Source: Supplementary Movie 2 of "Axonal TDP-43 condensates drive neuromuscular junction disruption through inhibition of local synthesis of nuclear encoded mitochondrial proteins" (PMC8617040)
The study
The authors grow mouse motor neurons with muscle cells in microfluidic chambers, where axons reach the muscle in a separate distal compartment. They test how axonal TDP-43, local protein synthesis and mitochondria relate to neuromuscular junctions.

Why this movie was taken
It is the recording before irradiation, to be compared with a later one of irradiated co-cultures. Wild-type motor neurons carry mito-KillerRed, a mitochondria-targeted protein used to cause oxidative damage when lit at 560 nm; no irradiation has been done yet. Co-cultures about 12 days old were loaded with the calcium dye Oregon Green BAPTA (brighter when calcium rises). Single panel, spinning disk confocal; the false colours appear to show dye intensity, but no colour key is given. The description states 60 ms intervals, 500 frames, 30 s; this file has 166 frames and a clock from 00:00 to 45:00 marked "ms", so real timing is unsure. No scale given.

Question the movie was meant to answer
Does calcium signal in the muscle change during the recording before irradiation, and if so how often and where?

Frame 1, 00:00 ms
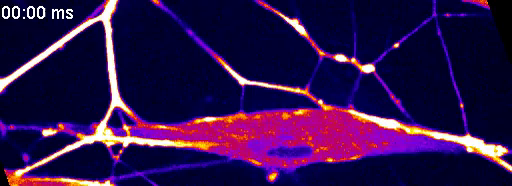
A muscle cell lies within a web of thin processes, most of them probably motor axons that have grown into the distal compartment. Several run along its edges or end on its upper membrane, where neuromuscular junctions could form, although no synaptic marker identifies one here. At a working junction, an axonal action potential opens presynaptic calcium channels and releases acetylcholine. The muscle membrane depolarises, the sarcoplasmic reticulum releases calcium and the fibre contracts; pumps then return the calcium to the store. Oregon Green BAPTA should report each such event as a brief brightening through the sarcoplasm. Cultured muscle can also fire without nerve input, so a transient alone would not prove transmission.

The axons' mito-KillerRed has not yet been activated, so this recording sets the baseline against which oxidative damage to axonal mitochondria will be judged. The muscle's sarcoplasm now gives a moderate, fairly even signal, with small brighter spots that may be dye trapped in organelles. An elongated region excludes dye, perhaps a vacuole or a nucleus. The axons are much brighter, but a single-wavelength dye also reflects loading and thickness, so this does not show that they hold more calcium. The muscle is plausibly at rest, but only later frames can tell.

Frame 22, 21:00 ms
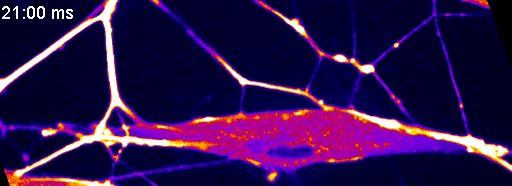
The muscle cell is firing repeatedly. Its sarcoplasm starts slightly raised, settles within one clock unit, then brightens and fades along its whole length five times, near 05:00, 09:00, 11:00, 15:00 and 19:00, each by about 9–17% over the level between pulses. Membrane excitation probably opens release channels along the sarcoplasmic reticulum, and SERCA and cytosolic buffers clear most of the calcium within a unit or two. The first frame probably caught the end of an earlier pulse, not rest as I had suggested.

The cell also twitches. With each pulse its two ends are drawn toward the middle by well under 1% of its length, tugging the attached processes with them, then relax; drift could not move the ends in opposite directions. At 05:00 and 19:00 the calcium signal peaks first and the shortening is greater one unit later, as expected when calcium drives the myofibrils.

The unsaturated axon branches show no matching pulses, which argues against lamp flicker but does not reveal the trigger. Cultured muscle without neurons can also fire by itself (PMC5095645).

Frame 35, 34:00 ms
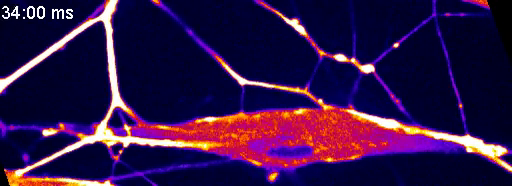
The muscle cell goes from single calcium pulses to a larger, summed rise. After a few low frames its sarcoplasm brightens by about 12% at 25:00 and recovers by 27:00, then by about 22% at 29:00 and recovers by 31:00. At 32:00 it rises again, stays partly raised through 33:00, and jumps to about 30% above baseline at 34:00. The sarcoplasmic reticulum probably released again before SERCA and buffers had cleared the previous pulse, so the two added together.

No rise shows a spread from one end or from an axon contact. That is expected: in other cultured muscle cells a depolarisation started at one spot raises calcium through the whole cell in under 25 ms (PMC5593883), too fast to follow here.

The ends of the cell pull inward with each pulse, most at 34:00, when the shortening is building along with the calcium. The muscle is therefore mature enough to couple excitation to contraction, although the movement stays below 1% of its length. The unsaturated axon branches hold their signal, so illumination did not change, and whether an axon or the muscle itself started these events remains unknown.

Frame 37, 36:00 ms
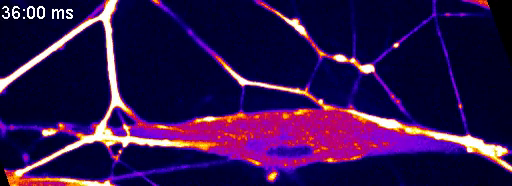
The muscle cell holds its large calcium rise for one more unit and then clears most of it. Its sarcoplasm is about 30% above baseline at 34:00, slightly higher at 35:00, and only about 8% above by 36:00. Most single pulses lose the bulk of their rise within one unit, so a second release close behind the first probably kept calcium up. Once release stopped, SERCA, spread through the sarcoplasmic reticulum, and cytosolic buffers would take calcium back in everywhere at once. No part of the cell visibly recovers first, though a fast sequence could fall between frames.

The cell shortens further by 35:00 as calcium stays high, then relaxes most of the way by 36:00. The summed calcium gives the largest shortening so far, which fits a twitch graded by calcium.

The axon branches hold their signal, so neither bleaching nor a lamp change explains the fall. The fine bright spots persist while the sarcoplasm around them darkens, which supports dye held in organelles. No preceding axonal signal identifies a nerve trigger.

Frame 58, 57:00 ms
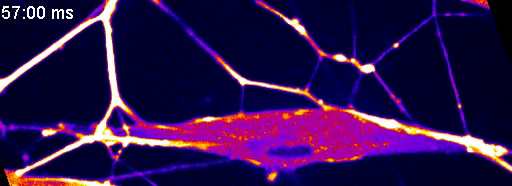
The muscle cell finishes recovering, then fires five more times. Its sarcoplasm eases to baseline by 39:00 and brightens at 40:00, 48:00, 51:00, 54:00 and 56:00, by about 14–25% each time, staying low from 42:00 to 47:00. Most pulses lose nearly all of their rise within one unit. The one at 54:00 has only partly cleared when the next arrives two units later, and that one is nearly gone by 57:00. The sarcoplasmic reticulum evidently regains releasable calcium very quickly, since releases so close together are of similar size.

If the file keeps about every third 60 ms frame, one unit is about 0.18 s and the gaps run from roughly 0.4 to 1.4 s. Such irregular timing could reflect motor axon firing or the muscle's own excitability.

The cell's ends pull inward with every pulse and relax after it, so each release produces a small twitch. The unsaturated axon branches keep their signal but are shifted where the contracting cell pulls on them. The dye-poor region brightens much less than the sarcoplasm; nuclear calcium often follows cytosolic calcium, so a vacuole now seems likelier.

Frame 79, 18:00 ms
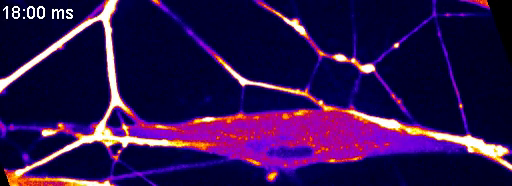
The muscle cell fires again at 00:00 and at 13:00, with a long quiet spell between. Its sarcoplasm, nearly settled by 57:00, is about 19% raised when the clock wraps to 00:00, half cleared at 01:00 and back to its low level by 02:00. It stays low until 12:00, then rises by about 22% within one unit, is mostly cleared at 14:00 and settled by 15:00.

About 13 clock units separate the two releases, roughly 2.3 s under the same timing assumption and the longest gap so far. The release that follows is no larger than those that came 2–5 units apart, so a fuller store does not seem to give a bigger pulse. The pause more probably reflects a lapse in excitation than an empty reticulum.

The two ends of the cell draw inward slightly with both pulses and stay still through the quiet spell, which ties the movement to calcium rather than to drift. The fine spots brighten with the sarcoplasm and fall back with it. The unsaturated axon branches show no matching pulse, but a brief axonal trigger is not ruled out.

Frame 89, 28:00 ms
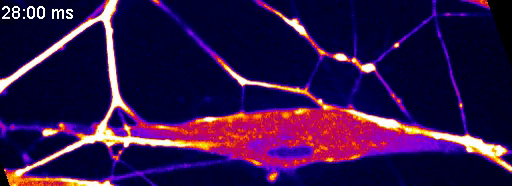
The muscle cell ends its quiet spell with three calcium releases in quick succession. Its sarcoplasm is low from 18:00 to 21:00, brightens by about 17% at 22:00 and is back down by 23:00. It rises by about 11% at 24:00, remains nearly as high at 25:00 and clears by 26:00, then brightens by about 23% at 28:00. Gaps of 2 and 4 units, roughly 0.4 and 0.7 s under the same timing assumption, follow about 9 units without a release, so firing remains irregular. The lower middle rise need not be a weaker release: its peak may have fallen between frames.

That middle pulse separates the steps of the twitch. The calcium signal is already up at 24:00 while the ends have barely moved, and the shortening is clear at 25:00 as calcium begins to fall. The force-bearing filaments therefore lag the calcium, as expected.

The body brightens broadly, the thin tapered end less, perhaps because it holds less dye-filled cytoplasm in focus. The mottling at 28:00 is probably pixel noise, not local calcium sparks. The unsaturated axon branches show no matching pulse, so the trigger remains unidentified.

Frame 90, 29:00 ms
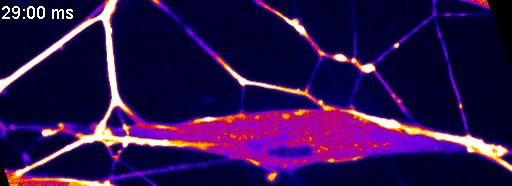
The muscle cell has already passed the top of its strong transient and has cleared almost all of it. The signal drops across the whole cell body and toward the tapered end within one clock unit, about 0.2 s under the earlier timing assumption, from about 23% above baseline to about 1%. A fall this broad and complete suggests that release has stopped while SERCA, spread through the reticulum, takes calcium back in, with cytosolic buffers perhaps helping. Common Oregon Green BAPTA dyes bind calcium tightly and let it go slowly, so free calcium may have fallen even faster than the signal.

The muscle relaxes over the same step: its ends, drawn inward at 28:00, return most of the way toward their resting places. Most of the fine mottling fades with the sarcoplasm, while the larger spots near the membrane and a few beside the dye-poor region persist, as expected of dye held in organelles. The axon branch touching the upper membrane keeps its signal, arguing against a lamp change but revealing no trigger.

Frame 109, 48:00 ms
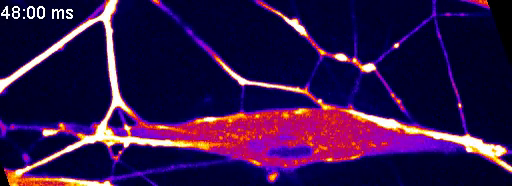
The muscle cell fires six more times. Its sarcoplasm brightens and recovers at 32:00, 34:00, 37:00, 40:00 and 43:00, by about 9–18%, stays low through 44:00–46:00, then brightens by about 24% at 48:00. The gaps are 2–5 clock units, roughly 0.4–0.9 s under the earlier assumption, so the sarcoplasmic reticulum releases and refills without visible fatigue.

Each pulse comes with a twitch. At 37:00, 40:00 and 43:00 the cell shortens as much as or more than it did at 28:00, although the dye signal is lower. Those frames probably caught the pulses late, with calcium already falling while the myofibrils were still pulled in. The height of a single sampled frame is therefore a poor guide to how strong a release was, and the lower rises are best read as real pulses, not as doubtful events.

The rise involves the whole cell body, less toward the tapered end, with no visible starting point. The unsaturated axon branches show no matching pulses, though some are dragged by the contracting muscle, so the trigger remains unidentified.

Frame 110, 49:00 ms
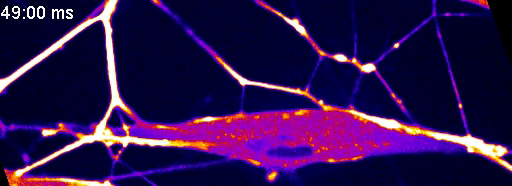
The muscle cell has cleared nearly all the calcium it released at 48:00. Its sarcoplasm drops across the cell body within one clock unit, about 0.2 s under the earlier timing assumption, from about 24% to about 2% above baseline. The fall matches the one from 28:00 to 29:00, so strong transients end in a similar way: release through the sarcoplasmic reticulum's channels probably shuts off quickly, while SERCA and cytosolic buffers remove calcium throughout the cell. No part visibly recovers first.

The muscle relaxes as calcium falls, its drawn-in ends moving back almost to their resting places. The spots beneath the upper membrane remain, but some dim with the sarcoplasm. They probably combine organelle-held dye with signal from the surrounding cytosol, and none shows calcium lingering beneath an axon contact. The axon branch reaching that membrane keeps its signal, so a lamp change is unlikely. Neither its steadiness nor the muscle's uniform recovery reveals what triggered the release.

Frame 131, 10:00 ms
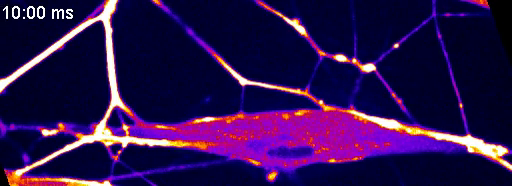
The muscle cell fires four more times and is quiet again by the end. Its sarcoplasm brightens by about 18–23% at 51:00, 53:00, 59:00 and 06:00, with most of each rise lost within one unit, and stays low from 08:00 to 10:00. The gaps are 3, 2, 6 and 7 clock units, roughly 0.4 to 1.3 s under the earlier assumption, so the tight pairing gives way to wider spacing. The pulses stay similar in size across these gaps, so the sarcoplasmic reticulum evidently regains releasable calcium within half a second or so, with SERCA and buffers clearing the cytosol in between.

Each pulse makes the cell twitch: its ends are drawn inward and then relax.

A paler, rounded patch beside the dye-poor region brightens with the sarcoplasm, by an even larger fraction, while the dye-poor region responds much less. The patch could be a nucleus following cytosolic calcium, which would suit the neighbouring region being a vacuole. The unsaturated axon branches show no matching pulses, so the trigger remains unknown.

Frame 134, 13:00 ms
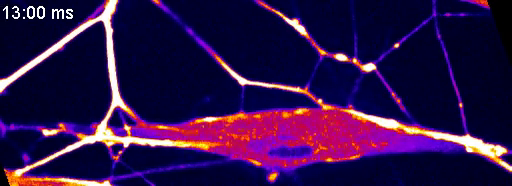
The muscle cell releases calcium again after a short rest at baseline. Its sarcoplasm stays low and flat from 10:00 to 12:00, then brightens by about 21% across the whole body and into both tapers, more weakly toward the one that has responded least before, within a single clock unit, about 0.2 s under the earlier timing assumption. No leading edge is visible, so membrane depolarisation probably opened release channels along the sarcoplasmic reticulum nearly together, although a fast wave could be missed.

About 7 clock units, roughly 1.3 s, separate this rise from the 06:00 one, the same as the gap before it and wider than most earlier gaps. The cell is firing more slowly, but its pulses are no smaller.

The muscle twitches as calcium rises, both ends drawing inward and pulling the attached processes. The rounded patch brightens too while the dye-poor region does so much less, again suiting a nucleus beside a vacuole. The axon branch reaching the upper membrane keeps its signal but is shifted outward as the shortening body bulges, leaving the trigger unknown.

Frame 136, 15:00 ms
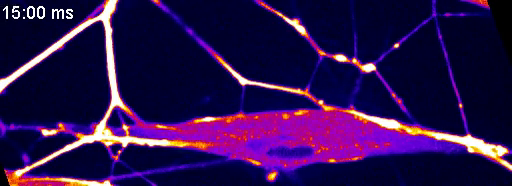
The muscle cell clears its latest calcium pulse almost completely within one clock unit. Its sarcoplasm drops across the whole body from about 21% above baseline at 13:00 to about 1% at 14:00, about 0.2 s under the earlier timing assumption, and is at baseline by 15:00. Release channels have probably closed while SERCA and cytosolic buffers take up calcium throughout the cell, leaving little or no slow tail. The muscle relaxes in the same step, its ends returning to their resting places.

The rounded patch beside the dye-poor region dims as quickly as the sarcoplasm. Nuclear calcium often decays more slowly than cytosolic calcium, so this weakens my nucleus reading, although a lag shorter than one unit would not show; cytoplasm above or below a nucleus or vacuole could give the same signal. No spot under the upper membrane stays at its peak level, and the axon branches there keep their signal.

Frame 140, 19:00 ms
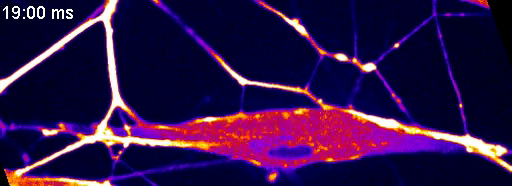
The muscle cell fires again after a few units at baseline. Its sarcoplasm stays low and flat from 15:00 to 18:00, then brightens by about 24% within one clock unit across the body, with the usual weaker response toward one taper and no visible starting point.

About 6 clock units separate this rise from the one at 13:00, roughly 1.1 s under the earlier timing assumption. The last four gaps are 6, 7, 7 and 6 units, so the cell, which earlier fired in tight, uneven groups only 2–5 units apart, is now close to regular. Those shorter gaps show that the sarcoplasmic reticulum can release again much sooner than this, so its recovery does not set the present pace; how often the membrane is excited probably does.

The muscle twitches with the release, its ends drawing inward and its attached processes moving with them. The dye-poor region responds only faintly. The unsaturated axon branches show no matching change in signal, so a nerve trigger remains unproven.

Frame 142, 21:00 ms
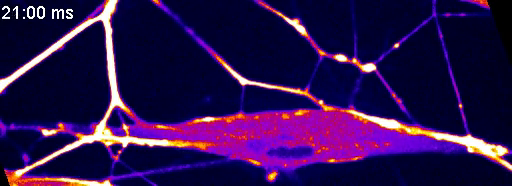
The muscle cell clears its latest calcium pulse quickly and almost completely. Its sarcoplasm dims across the whole body between 19:00 and 20:00, about 0.2 s under the earlier timing assumption, from about 24% to about 3% above baseline, and the small remainder is nearly gone by 21:00. The pulse at 13:00 ended the same way, so a steep drop with only a slight tail seems typical of this cell. Release has probably shut off while cytosolic buffers and SERCA take up the bulk of the calcium; slower pumping at low calcium, or slow unloading of the dye, could account for the last few percent.

The muscle relaxes as calcium falls, its ends moving back out. The weaker-responding taper dims too, and the rounded patch falls along with the sarcoplasm, giving no clear sign of delayed nuclear recovery. Spots beneath the upper membrane persist but lose some signal, so no lingering calcium is evident at an axon contact. The unsaturated axon branches keep their signal.

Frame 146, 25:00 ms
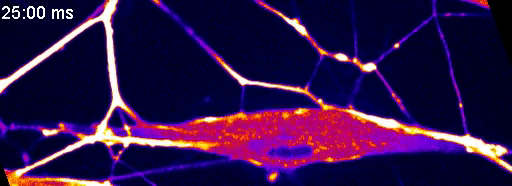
The muscle cell releases calcium again in a run that now looks almost regular. Its sarcoplasm is at baseline from 21:00 to 24:00, then brightens by about 25% across the whole body within one clock unit, again less toward one taper and with no visible starting point. The rises at 06:00, 13:00, 19:00 and 25:00 are 7, 6 and 6 units apart, roughly 1.1 to 1.3 s under the earlier timing assumption. After shorter, uneven gaps, the cell has settled into a slower and steadier pace. A repetitively firing axon could set this, but so could the muscle's own membrane, and the unsaturated axon branches, which show no matching pulse, cannot decide between them.

Each release in this run starts after the cytosol has settled, and each is about as large as the last, so SERCA is keeping the sarcoplasmic reticulum well filled. The muscle twitches with this one too, both ends drawing inward. Fine spots and those beneath axon contacts brighten together with the surrounding sarcoplasm, giving no sign of an earlier local rise.

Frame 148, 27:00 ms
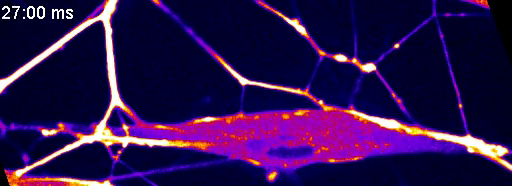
The muscle cell clears this calcium pulse as it did the earlier ones. Its sarcoplasm dims across the whole body and into both tapers from about 25% above baseline at 25:00 to about 6% at 26:00, and is back to baseline by 27:00. Release has probably shut off while cytosolic buffers and SERCA take up the calcium. Successive pulses still clear by a similar amount, so removal shows no sign of failing before any oxidative damage to the axons. The ends of the cell, drawn inward at 25:00, relax over the same step.

The rounded patch keeps a little more of its rise at 26:00 than the sarcoplasm does, which would suit a nucleus, but the difference is small.

A sliver of what may be a second muscle cell, at the edge of the field, also dims after 25:00. If it is firing in step, shared axonal input or electrical coupling could explain it; cultured muscle cells without neurons can be coupled (PMC5095645). The thin axon branches keep their signal, and spots beneath their contacts only lose signal with the sarcoplasm.

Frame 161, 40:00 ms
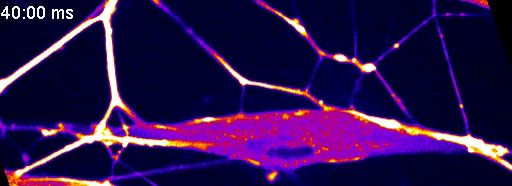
The muscle cell fires once more and then falls silent. Its sarcoplasm brightens by about 18% at 28:00, only 3 clock units after the last release, is still about 7% raised at 29:00, and settles by about 30:00. The ends of the cell draw inward as well, slightly more at 29:00 than at 28:00, so contraction again lags the calcium signal. The near-regular run thus ends with one early pulse.

From then until 40:00 neither the calcium signal nor the cell's length shows another pulse. A very brief event could fall between sampled frames, but the shape of the cell gives no hint of one. About 12 clock units have now passed since the last release, roughly 2.2 s under the earlier assumption. The cell paused for as long in the quiet spell before 13:00 and then fired at full size, so a depleted store is an unlikely cause. Probably the membrane was not excited, whether because an axon fell silent or the muscle's own firing paused. The thin axon branches show no matching pulse and cannot show which.

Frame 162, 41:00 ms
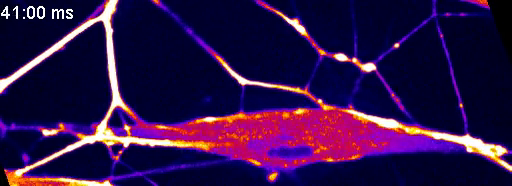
The muscle cell ends its pause with a new, broad calcium release and a twitch. Its sarcoplasm goes from baseline to about 25% above it within one clock unit, about 0.2 s under the earlier timing assumption. The rise spans the whole body, is again weaker toward one taper and has no visible starting point. Membrane excitation probably opened release channels along the sarcoplasmic reticulum almost together, and both ends of the cell pull inward at once.

About 13 clock units, roughly 2.3 s, separate this release from the one at 28:00, equal to the longest earlier gap. A prompt, cell-wide response shows that the store held releasable calcium, which supports a lapse in excitation, rather than depletion, as the reason for the pause.

The possible second muscle cell at the edge of the field also brightens, making firing in step more plausible, through shared axonal input or electrical coupling. The thin axon branches keep their signal, and spots beneath their contacts brighten along with the sarcoplasm, so the trigger remains unidentified.

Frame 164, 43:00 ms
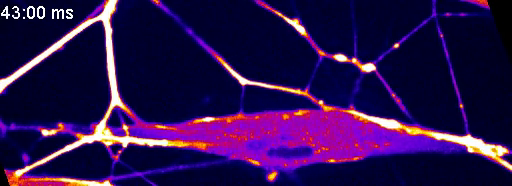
The muscle cell clears its latest calcium pulse in the usual way. Its sarcoplasm dims across the whole body and into both tapers between 41:00 and 42:00, from about 25% to about 2% above baseline, and is settled by 43:00. Release has probably stopped while SERCA and cytosolic buffers take up the calcium, and the cell's ends relax outward. The clearance after a long pause looks like that within the close run, so recent firing has not obviously altered removal.

The possible second muscle cell at the edge of the field dims over the same step. It has brightened with most releases, but not all: it barely changed at 56:00 in the first pass, and it sometimes brightened alone, as at 46:00 in the second. The two cells may share some input or coupling without being locked together.

So far I count about 34 cell-wide releases, each with a small twitch, or slightly more than one per second on average if the file spans 30 s. This unirradiated baseline is therefore very active, although nerve drive remains unproven: the thin axon branches show no matching pulses.

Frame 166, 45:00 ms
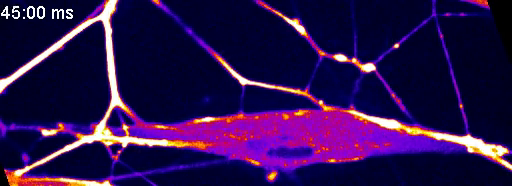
The muscle cell ends the recording at rest. Its sarcoplasm stays at baseline from 43:00 to 45:00: a hint of dimming at 44:00 and of recovery at 45:00 are hardly larger than frame-to-frame flicker, and the cell's ends do not move, so I count no new release. SERCA has probably returned the last pulse to the sarcoplasmic reticulum.

The unirradiated baseline is therefore about 34 cell-wide releases, each with a small twitch, with gaps from 2 to 13 clock units, roughly 0.4 to 2.3 s if the file spans 30 s. Firing is denser in the first two passes of the clock (14 releases each) than in the third (6 in 46 units), but late pulses are as large as early ones, so release itself has not run down. The level between pulses falls by about 7% over the movie, perhaps from slow bleaching. The thin axon branches show no matching pulses, but brief axonal spikes could fall between frames or barely alter the dye, so nerve drive is neither shown nor excluded. Blocking acetylcholine receptors would test it.

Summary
In co-culture, motor axons reach the muscle cell. Excitation of its membrane normally makes the sarcoplasmic reticulum release calcium, which drives contraction and which SERCA pumps return. Oregon Green BAPTA reports each release as a brightening of the sarcoplasm. The clock wraps at 60 units, so I count three passes.

The muscle fires throughout. In the first pass it releases calcium 14 times, singly and in tight groups, with a summed rise at 34:00–35:00 the largest of the movie. In the second it fires another 14 times, with a quiet spell from about 02:00 to 12:00 and a dense series from 22:00 to 59:00. In the third, releases at 06:00, 13:00, 19:00 and 25:00 are nearly regular, then come 28:00, a pause, and a last one at 41:00; the cell ends at baseline. Most pulses rise within one unit and lose most of their height in the next, suggesting that release stops promptly while buffers and SERCA remove calcium.

Every pulse comes with a twitch: the two ends draw toward the middle by under 1% of the cell's length, pulling attached processes, and relax. The unsaturated axon branches show no matching change in signal, arguing against lamp flicker. The level between pulses falls about 7%, perhaps from bleaching.

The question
Yes: muscle calcium changes repeatedly before irradiation. I count about 34 transients, about 9–32% above baseline, with gaps of 2–13 units. If 166 frames span 30 s, that is slightly more than one per second, with gaps of about 0.4–2.3 s. They involve the whole cell body, more weakly one taper, with no resolved starting point. Frames at 24:00 and 25:00 of the third pass show baseline and release. The count is a minimum, because brief events may fall between frames, and true timing is unsure. The later recording of this field, after irradiation, shows only four such transients in the same number of frames, still with twitches of similar or greater size. That fits a loss of excitation more than a failing muscle, but this pair alone does not exclude a change with time. Nothing here shows that nerve input caused the transients.

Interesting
First, the muscle is contractile, and calcium leads the movement: in several pulses the calcium signal is high one unit before the shortening is greatest. I am confident of the twitch, less of the delay at this sampling. Image at full rate and block myosin, which should spare the calcium pulse and abolish the movement.

Second, firing changes from tight, uneven groups (gaps often 2–5 units) to near-regular gaps of 6–7, without smaller pulses. A change in axon firing or in the muscle's own pacemaker could explain this; cultured muscle without neurons can fire by itself (PMC5095645). Record longer, block acetylcholine receptors, and image axons at an unsaturated exposure.

Third, a sliver of a possible second muscle cell brightens with most of the main cell's pulses, yet sometimes brightens alone and once stays flat. Scattered light would not skip pulses, so partly shared input or electrical coupling seems more likely. My confidence is low, as little of it is visible. Image both cells fully, then block acetylcholine receptors and gap junctions separately.

